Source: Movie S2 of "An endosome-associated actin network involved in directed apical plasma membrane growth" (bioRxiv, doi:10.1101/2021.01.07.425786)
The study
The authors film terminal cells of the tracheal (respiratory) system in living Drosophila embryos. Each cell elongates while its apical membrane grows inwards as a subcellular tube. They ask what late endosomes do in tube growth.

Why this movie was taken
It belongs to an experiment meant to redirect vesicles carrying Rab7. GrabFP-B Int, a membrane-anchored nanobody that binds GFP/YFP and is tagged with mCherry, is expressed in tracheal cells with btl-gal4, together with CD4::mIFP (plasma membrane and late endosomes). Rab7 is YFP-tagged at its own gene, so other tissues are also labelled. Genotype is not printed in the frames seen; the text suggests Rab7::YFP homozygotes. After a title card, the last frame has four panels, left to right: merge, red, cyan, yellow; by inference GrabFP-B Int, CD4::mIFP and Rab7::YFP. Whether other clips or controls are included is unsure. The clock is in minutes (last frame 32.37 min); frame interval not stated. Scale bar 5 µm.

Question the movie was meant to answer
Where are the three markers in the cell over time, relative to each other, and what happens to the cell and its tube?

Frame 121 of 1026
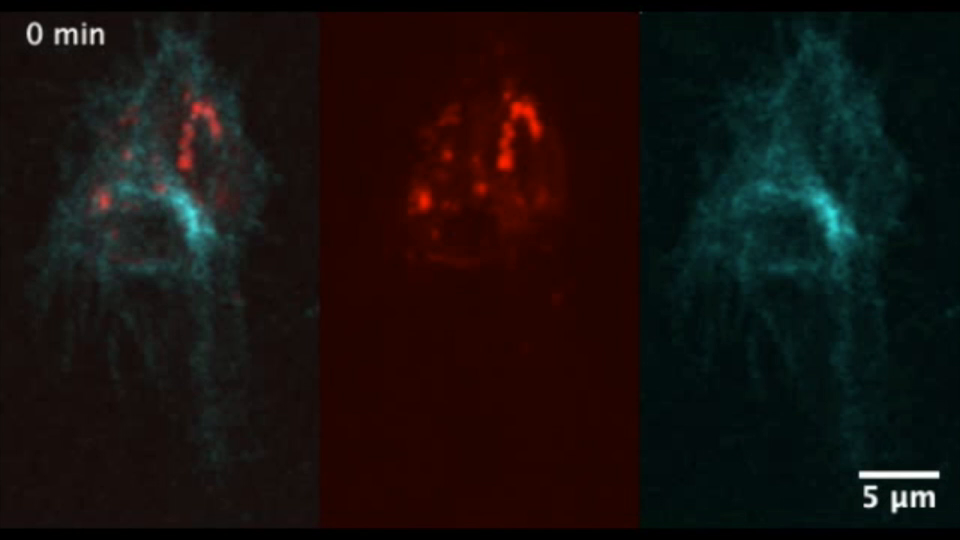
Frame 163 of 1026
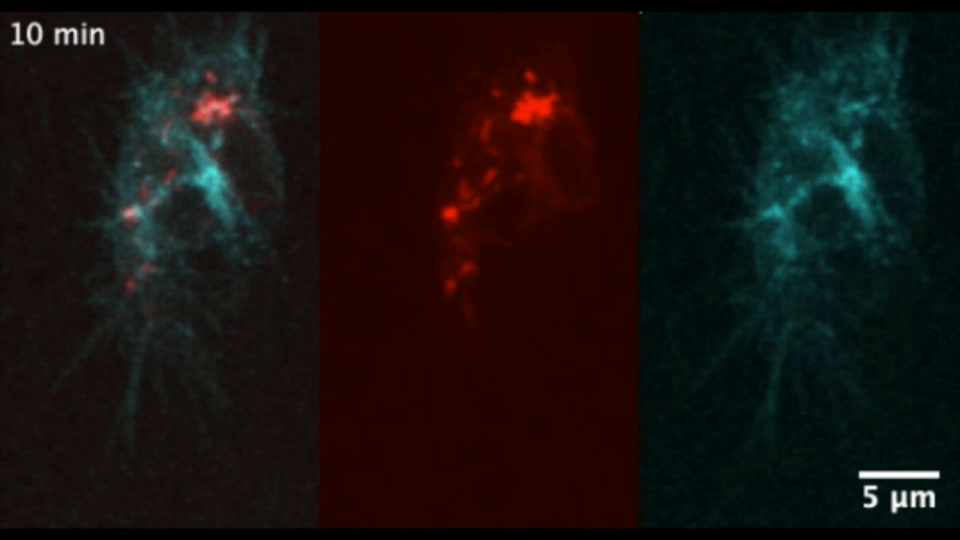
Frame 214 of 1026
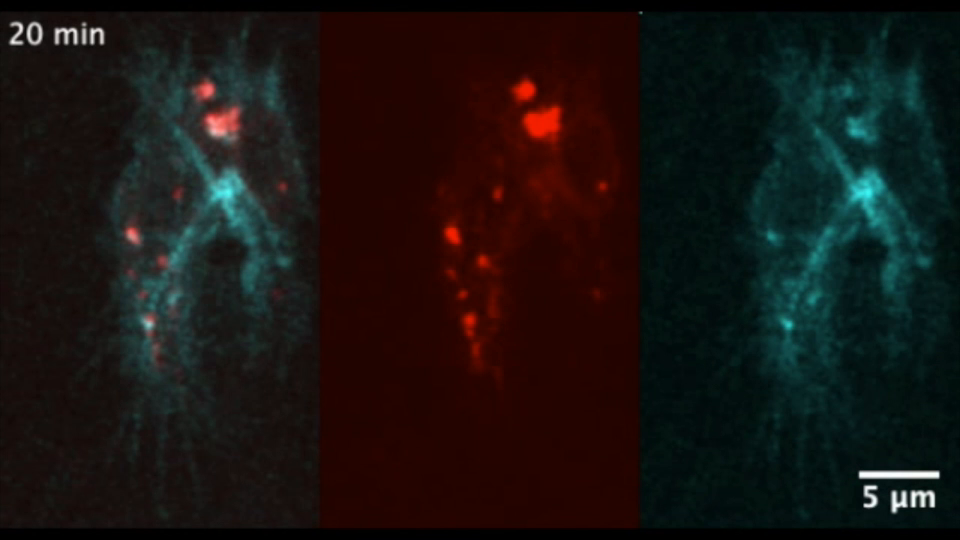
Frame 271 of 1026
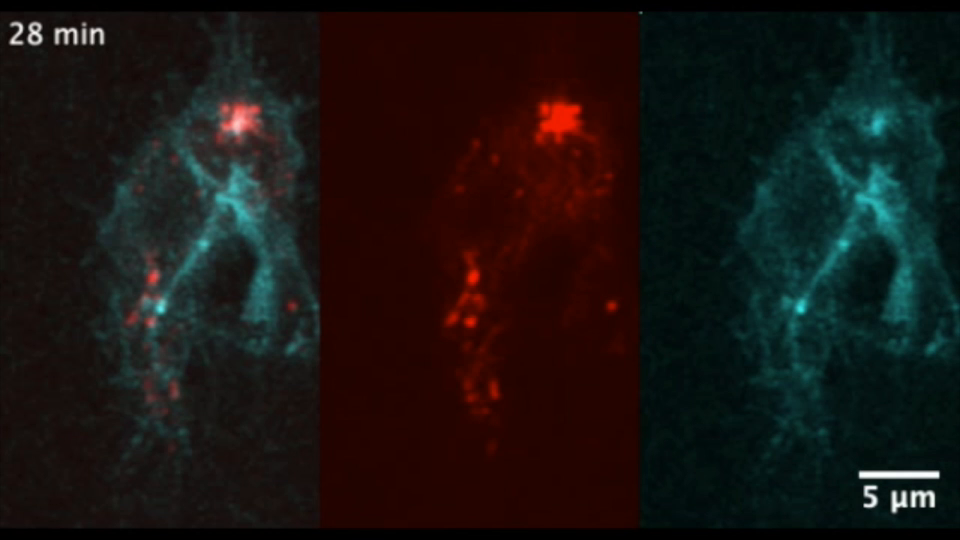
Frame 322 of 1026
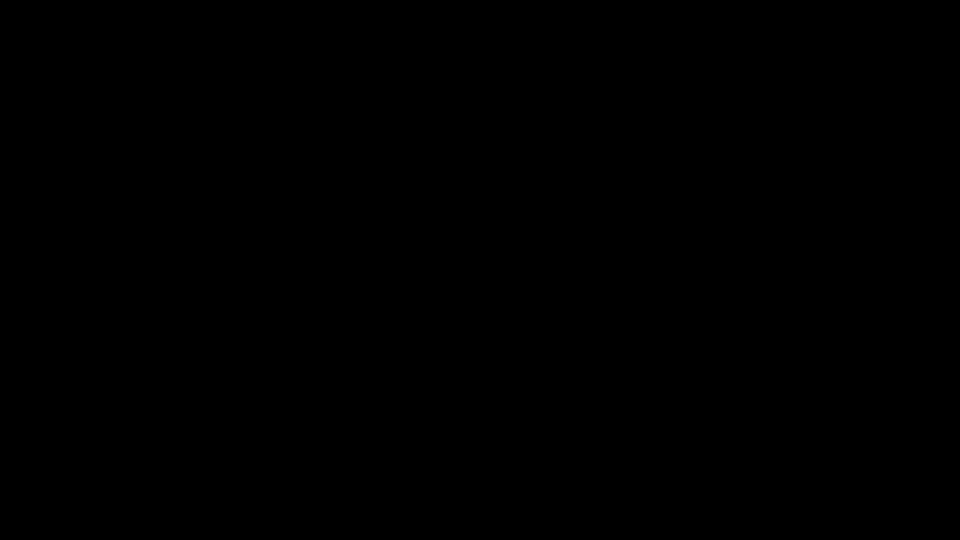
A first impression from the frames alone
A large late-endosome rosette forms in the probable fusion cell, with and without Rab7::YFP, and may be a fusion-cell lysosome-related organelle pool rather than a nanobody product. Seen: in clip 1, which shows no Rab7::YFP, anchor goes from a hook to one cluster by 10 min and a star-shaped rosette by 28 min, in the cell across the CD4 contact line from the filopodial front. In clip 2 a similar rosette, positive for all three markers, lies in the equivalent rounded cell from 0 to 39.84 min. The opposite group of tracheal cells also holds a large anchor- and CD4-rich cluster. In both clips the rosette lies on the side of its cell away from the terminal cell's usual front. In clip 2 that side faces the opposite branch. Known from other work: tracheal fusion cells use secretory lysosome-related organelles to join lumens. Inference: the rosette may be that cell-type-specific pool gathering near the future fusion site, with the stable mCherry anchor merely revealing it. If so, the most striking cluster in the movie is weak evidence for Rab7 capture.

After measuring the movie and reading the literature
Trap protein clumps in terminal cell's neighbour
In one filmed cell, a large clump of the GFP-trap protein gathers beside the growing airway cell although no tagged Rab7 is there to trap, so such a clump is not by itself evidence of Rab7 capture; whether it is a natural store of fusion-related lysosomes is untested.

Three tests this idea needs could not be run: a fusion-cell or lysosome-related-organelle marker, a filmed lumen fusion, and a stage-matched neighbour cell without the trap. What follows is what the pixels allow.

Dorsal tracheal branches end in a terminal cell, which grows a subcellular tube, and a fusion cell, which joins its partner across the midline. In 2 of 3 clips of Movie S2, one cell each, the most striking cluster of the GFP trap lies in the rounded cell beside the terminal cell. By position this is probably the fusion cell. In clip 3 the dominant aggregate lies in the terminal cell (supplied stills, not measured).

The cluster is real. In clip 1, without Rab7::YFP, pieces of anchor join into a dominant mass from 8 min, split at times, and are compact at 22 and 28 min. The region's share of bright anchor stays near three quarters, so this is compaction rather than recruitment. CD4 enrichment comes late: contrast is 1.3-1.8 until 14 min and 2.35-3.0 from 20 min. In clip 2 the cluster persists for 40 min with all three markers, and Rab7::YFP is far above shifted-mask nulls. It stays on the side facing the opposite group; the gap falls from 15.3 to 9.8 um, but the cell moves and the other cluster is cropped.

The first reader's cautionary point holds for the cell shown: a cluster that forms without Rab7::YFP (1 of 1) is not by itself evidence of Rab7 capture. The paper already reports trap aggregates and shows one in Fig. 2A. It does not, in the passages read, say that the largest lies in the neighbour; in Fig. 2E the terminal-cell outline excludes it.

The positive inference, a native fusion-cell pool merely revealed, is untested and less likely. In Movie S1's control neighbour (1 cell) no CD4 rosette is seen, while the shrb mutant's equivalent cell has one. This is weak evidence: clip 1's cluster scores no higher than the control until about 16-20 min, and by then the control neighbour is leaving the frame. For the idea, anastomosing tracheal cells use Rab7-positive secretory lysosomes; but fusion cells also move MTOC and Golgi to the contact side, so position does not tell a native pool from an aggregate.

I favour an anchor-driven aggregate (about 50%), with a native pool at about 20%. The practical point is modest: in these images, clusters outside the terminal-cell outline should not be counted as captured terminal-cell endosomes.

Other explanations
1) Native fusion-cell pool of secretory lysosomes revealed by a stable anchor (about 22%). For: Mathew et al. 2020 state that anastomosing tracheal cells use Rab7-positive secretory lysosomes, citing Caviglia 2016; in clip 2 the cluster is on the side facing the opposite group, which has a cluster too. Against: no CD4 rosette in the one S1 control cell (weak, see above); CD4 is low in clip 1's cluster at first; in clip 3 the dominant aggregate is in the terminal cell and no single rosette is evident in the neighbour (supplied stills, unmeasured).
2) Golgi/MTOC-centred membrane cluster (about 15%). Kato et al. 2016 report MTOC and Golgi moving to the contact side of fusion cells. This could fix the position whatever the organelle. Untested here: no marker.
3) Rab7::YFP crosslinking as the cause (under 5%). Not required in clip 1 (1 of 1). It might strengthen the cluster: CD4 contrast is 3.1-5.3 in clip 2 against 1.3-3.0 in clip 1, one cell each with different display, so untested.
4) Display, splice or freeze artefact. Frozen frames exist, but the cluster persists over distinct time points and in two or three panels; rejected. Saturation limits intensity only.
Remainder: cell misassignment in projection or something else.

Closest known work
Nearest is the source paper itself (text and Fig. 2A). Nearest other paper opened: PMC7429744 (Mathew 2020), which says anastomosing tracheal cells use Rab7-positive secretory lysosomes and that shrb loss gives CD4 accumulations carrying Spin::RFP. Same: late-endosomal CD4 clusters in this system. Differs: no GrabFP, and no live rosette in a fusion cell in the passages read. Caviglia et al. 2016 is the primary source for fusion-cell lysosome-related organelles, known here only through that citation; searches did not find it. PMC4832058 (Kato 2016, opened): MTOC and Golgi reposition to the fusion contact. PMC5117212 (Escargot, opened): one tip cell of the dorsal branch becomes a fusion cell, the other a terminal cell. PMC5388529 (GrabFP, opened): GrabFP-BInt is basolateral in wing discs. PMC6592680 was opened and had no tracheal match. Left as new: only the remark that the largest aggregate lies in the neighbour in 2 of 3 clips, and the time course of its compaction in one cell.

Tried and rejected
Frozen frames, splices and saturation were checked: not the cause. Smooth monotonic coalescence was rejected (splits), and so was recruitment of anchor from outside the region (share flat). Chance overlap with abundant background Rab7::YFP was rejected with shifted masks. CD4 detector on the no-GrabFP control with the shrb cluster as positive control: no rosette found, but three limits: scores overlap clip 1's cluster at 0-14 min; the control neighbour leaves the frame; and in clip 1 at 0-18 min the best score in the wide region (1.9-4.0) was never the rosette, probably edge structures on faint background, so a wide-region maximum is not specific. At the last control time point (frame 292) the shrb maximum jumped to another structure and is excluded. S3, S4 and S5 undecided: fusion cell out of frame, too bright, or other genotype; bright CD4 patches in the wash-RNAi clip could not be assigned to a cell. Clip 3 should have been measured, but the call budget was spent.

